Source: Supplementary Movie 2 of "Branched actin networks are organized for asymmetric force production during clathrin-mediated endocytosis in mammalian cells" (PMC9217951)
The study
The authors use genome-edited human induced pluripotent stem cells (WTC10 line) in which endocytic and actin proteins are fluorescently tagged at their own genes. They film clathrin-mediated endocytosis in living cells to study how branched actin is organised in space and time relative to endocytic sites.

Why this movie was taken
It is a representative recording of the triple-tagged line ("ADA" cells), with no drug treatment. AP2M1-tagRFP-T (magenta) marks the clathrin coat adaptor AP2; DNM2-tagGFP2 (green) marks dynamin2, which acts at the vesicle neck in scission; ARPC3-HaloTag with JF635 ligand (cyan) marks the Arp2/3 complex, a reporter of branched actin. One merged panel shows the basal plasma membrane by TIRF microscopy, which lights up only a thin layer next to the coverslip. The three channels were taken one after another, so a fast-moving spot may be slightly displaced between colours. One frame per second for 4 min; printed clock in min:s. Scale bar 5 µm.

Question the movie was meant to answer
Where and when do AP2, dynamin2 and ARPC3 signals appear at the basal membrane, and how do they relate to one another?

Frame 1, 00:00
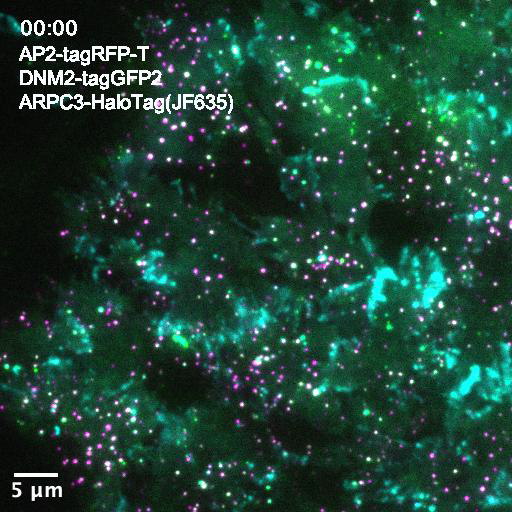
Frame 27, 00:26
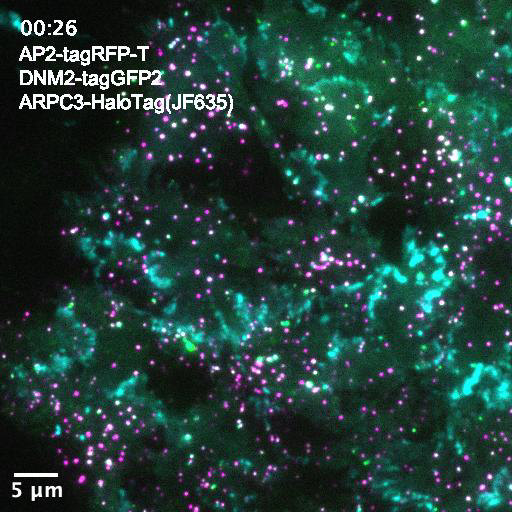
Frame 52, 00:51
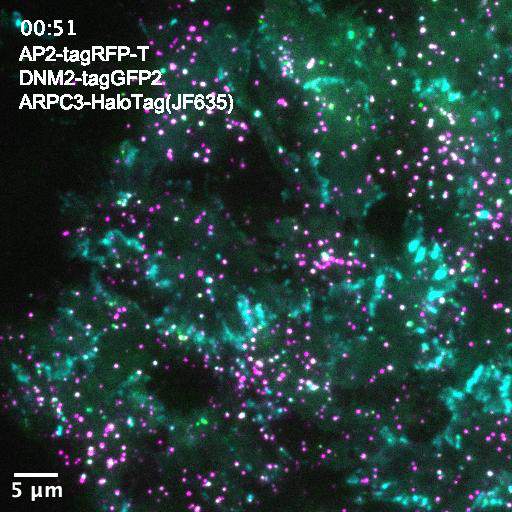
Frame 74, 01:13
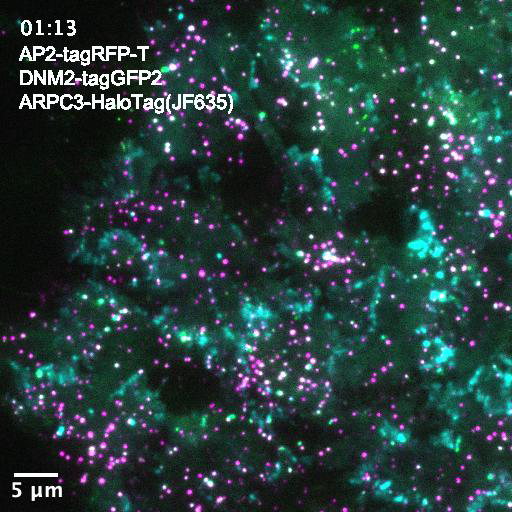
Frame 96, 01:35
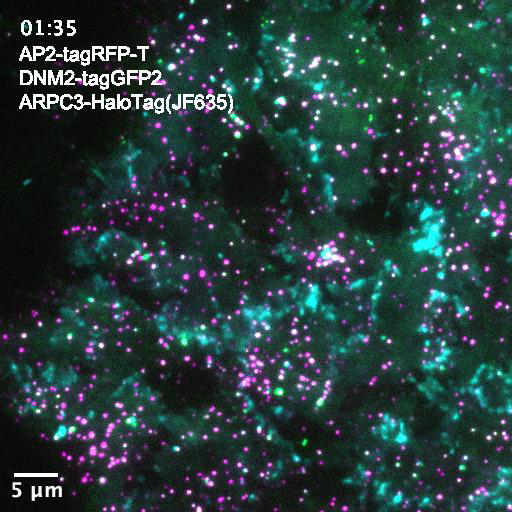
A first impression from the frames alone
A stationary micrometre-scale ARPC3 focus outlives the surrounding actin, rounds up and ends dynamin2-rich. Seen: this focus appears near the same place in essentially every sampled frame from 00:00 to about 02:56 and drifts only a little more than its own width. The fan, ribbons and patches around it remodel within tens of seconds. It starts bright with short arms, becomes a rounded body with a paler centre around 02:03-02:24, and looks increasingly dynamin2-rich and ARPC3-poor by 02:44-02:58. It is no longer obvious at 03:05. Established: Arp2/3 cores with dynamin2 that last minutes are typical of podosome- or invadosome-like adhesions, and actin-coated endosomes or stalled invaginations can also carry both. Inference: this may be a third class of branched actin, neither pit actin nor protrusion. The background and notes do not describe it.

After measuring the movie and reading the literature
One long-lived actin focus fades before dynamin
In one stem-cell movie a single micrometre-wide patch of the branched-actin complex Arp2/3 stays almost in place for about three minutes with clathrin coats at its edge, then fades over about 20 seconds and leaves a dynamin2-rich remnant for some ten seconds, an ending seen in only 1 of the 12 long-lived patches that could be scored.

Against a new class: the dynamin2-rich ending is a single event. Of 12 long-lived ARPC3 foci that could be scored in this movie, only this one ends with dynamin2 above ARPC3 and little AP2; of 32 mid-length ones, none. No adhesion or vesicle marker is present, so cause and identity are untested.

What is seen is one object. It can be followed from the first frame to about frame 196, drifting about 1 µm, with an area near 0.8-2 µm2 for most of its life. Its linked life, 182 s, is second of 681 compact tracks with a median of 14 s. One other lasts the whole movie, about a dozen exceed 75 s, and the Airyscan movie also has compact foci lasting two to three minutes. Longevity is therefore a tail, not an exception.

The middle of the story needs correcting. The core is not pale: the pale part is an AP2/dynamin2 cap half a micrometre off-centre, and AP2 at the core is near background. Coats lie at the margin in every frame to f150, but 11-21% of nearby random positions score as high. The body fragments near f150-155 before a compact oval remains.

The ending holds up. Between f166 and f186 ARPC3 falls by more than half while the dynamin2 estimate rises from about 20 to about 80; dynamin2 is still above half its peak at f196, when ARPC3 is nearly gone. Other actin keeps its normal green-to-ARPC3 ratio and field means are flat, arguing against crosstalk and bleaching. Green is clipped over most of the core until about f170, and an injected narrow spot would be missed early, so a late gain is supported but early absence is not. An unrelated dynamin2 spot arriving during the fade is not excluded.

At averaged pits ARPC3 outlasts dynamin2 (Figs 4a and 5b), so this order is unusual. The likeliest reading, at about 40%, is a persistent ventral Arp2/3 patch dismantling with dynamin2 present. The nearest opened paper, PMC3857171, shows dynamin2 concentrated where invadosomes disassemble; PMC7070051 reports the opposite order, dynamin2 before actin. A complex clathrin site or an actin-coated endosome remains possible. The passages and all seven main figures, with Supplementary Figs 1 and 2, do not show this object; the panels of Supplementary Figs 3-7 were not viewed. Unclipped channels and an adhesion marker over many foci would decide it.

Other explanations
1. Complex or stalled clathrin site or hub with offset actin (about 25%). For: AP2/DNM2 coats at the rim at f1-150; the paper shows off-centre actin, ARPC3 at plaques and splitting sites, and slower-moving ARPC3-positive sites (Fig. 5c). Against: no AP2 at the core; the Supp. Fig. 2a plaque keeps AP2 throughout; Fig. 4b ARPC3 durations are mostly under 40 s and Fig. 5a CME lifetimes mostly under 120 s; in Figs 4a and 5b ARPC3 outlasts DNM2.
2. Actin- and dynamin-coated endosome, macropinosome or tubule (about 20%). For: AP2-poor DNM2+ARPC3 remnant that shifts and vanishes; a second green-cyan body at (481-493,65-70), f95-165, with DNM2 excess 7-67. Against: nearly fixed for three minutes in the TIRF layer, irregular outline, no lumen resolved; that second body did not pass the ending test.
3. Unrelated DNM2 spot arriving during the fade, or display artefact (about 10%). For: the ending is 1 of 12; about 4-9% of DNM2 spots lack AP2; short tracks score no more often than displaced positions (3 of 284 against 17 of 1363); clipping. Against: green grows within the cyan oval; bleaching does not produce it; control for long tracks 0 of 55.
4. Base of a retracting protrusion or ruffle remnant (about 5%). For: a short cyan arm at f1-75. Against: the focus outlives it by about 100 s.

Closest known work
Nearest opened: PMC3857171 (passages). Dynamin2 throughout v-Src invadosome rosettes, sharply accumulated at the inner rim where they disassemble. Same: dynamin2 at a ventral actin structure, enriched where it disassembles. Differs: Src-transformed fibroblasts, rosettes, no AP2. Left as new: one such-looking ending at a single focus in an iPSC, with AP2 imaged.
PMC7070051 (opened, passages): clathrin/Dab2, BIN1 and DNM2 at podosome rings. Same: endocytic proteins around an actin core. Differs: RGD membrane, DNM2 peaks before F-actin.
PMC9217951 (source, opened): actin offset from coats at CME sites; no AP2-free focus described.
PMC9576739 (abstract only): branched actin along flat clathrin lattice edges; coat-centred.
PMC3206032 (abstract only): adhesive ventral F-actin waves; propagating, not stationary.
One keyword search for podosomes in human pluripotent cells found no match; weak evidence of absence.

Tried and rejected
- Several unrelated foci passing through one place: rejected by continuity, though lobes join and leave.
- Bleaching: rejected, field means flat over f161-201.
- Clipped green alone: rejected for about f165-186 by flank slopes and injection; open for f1-150.
- DNM2-rich ending as a rule: rejected, 1 of 12, 0 of 32, 3 of 284. Looser thresholds: D>30 with AP2<30 gives 1 of 12, 1 of 32, 4 of 284 (controls 0 of 57, 0 of 151, 15 of 1363); D>25 with AP2<35 gives 1 of 12, 1 of 32, 8 of 284 (controls 1 of 53, 1 of 149, 37 of 1369). A check, without an AP2 limit, gave DNM2 excess above 30 at the end in 33% of 15 long tracks against 13% of short ones.
- AP2 enrichment at the rim: not above nearby positions.
- A check returned no output and was rerun as a check. A check failed its positive control for the main movie and was replaced by a check.

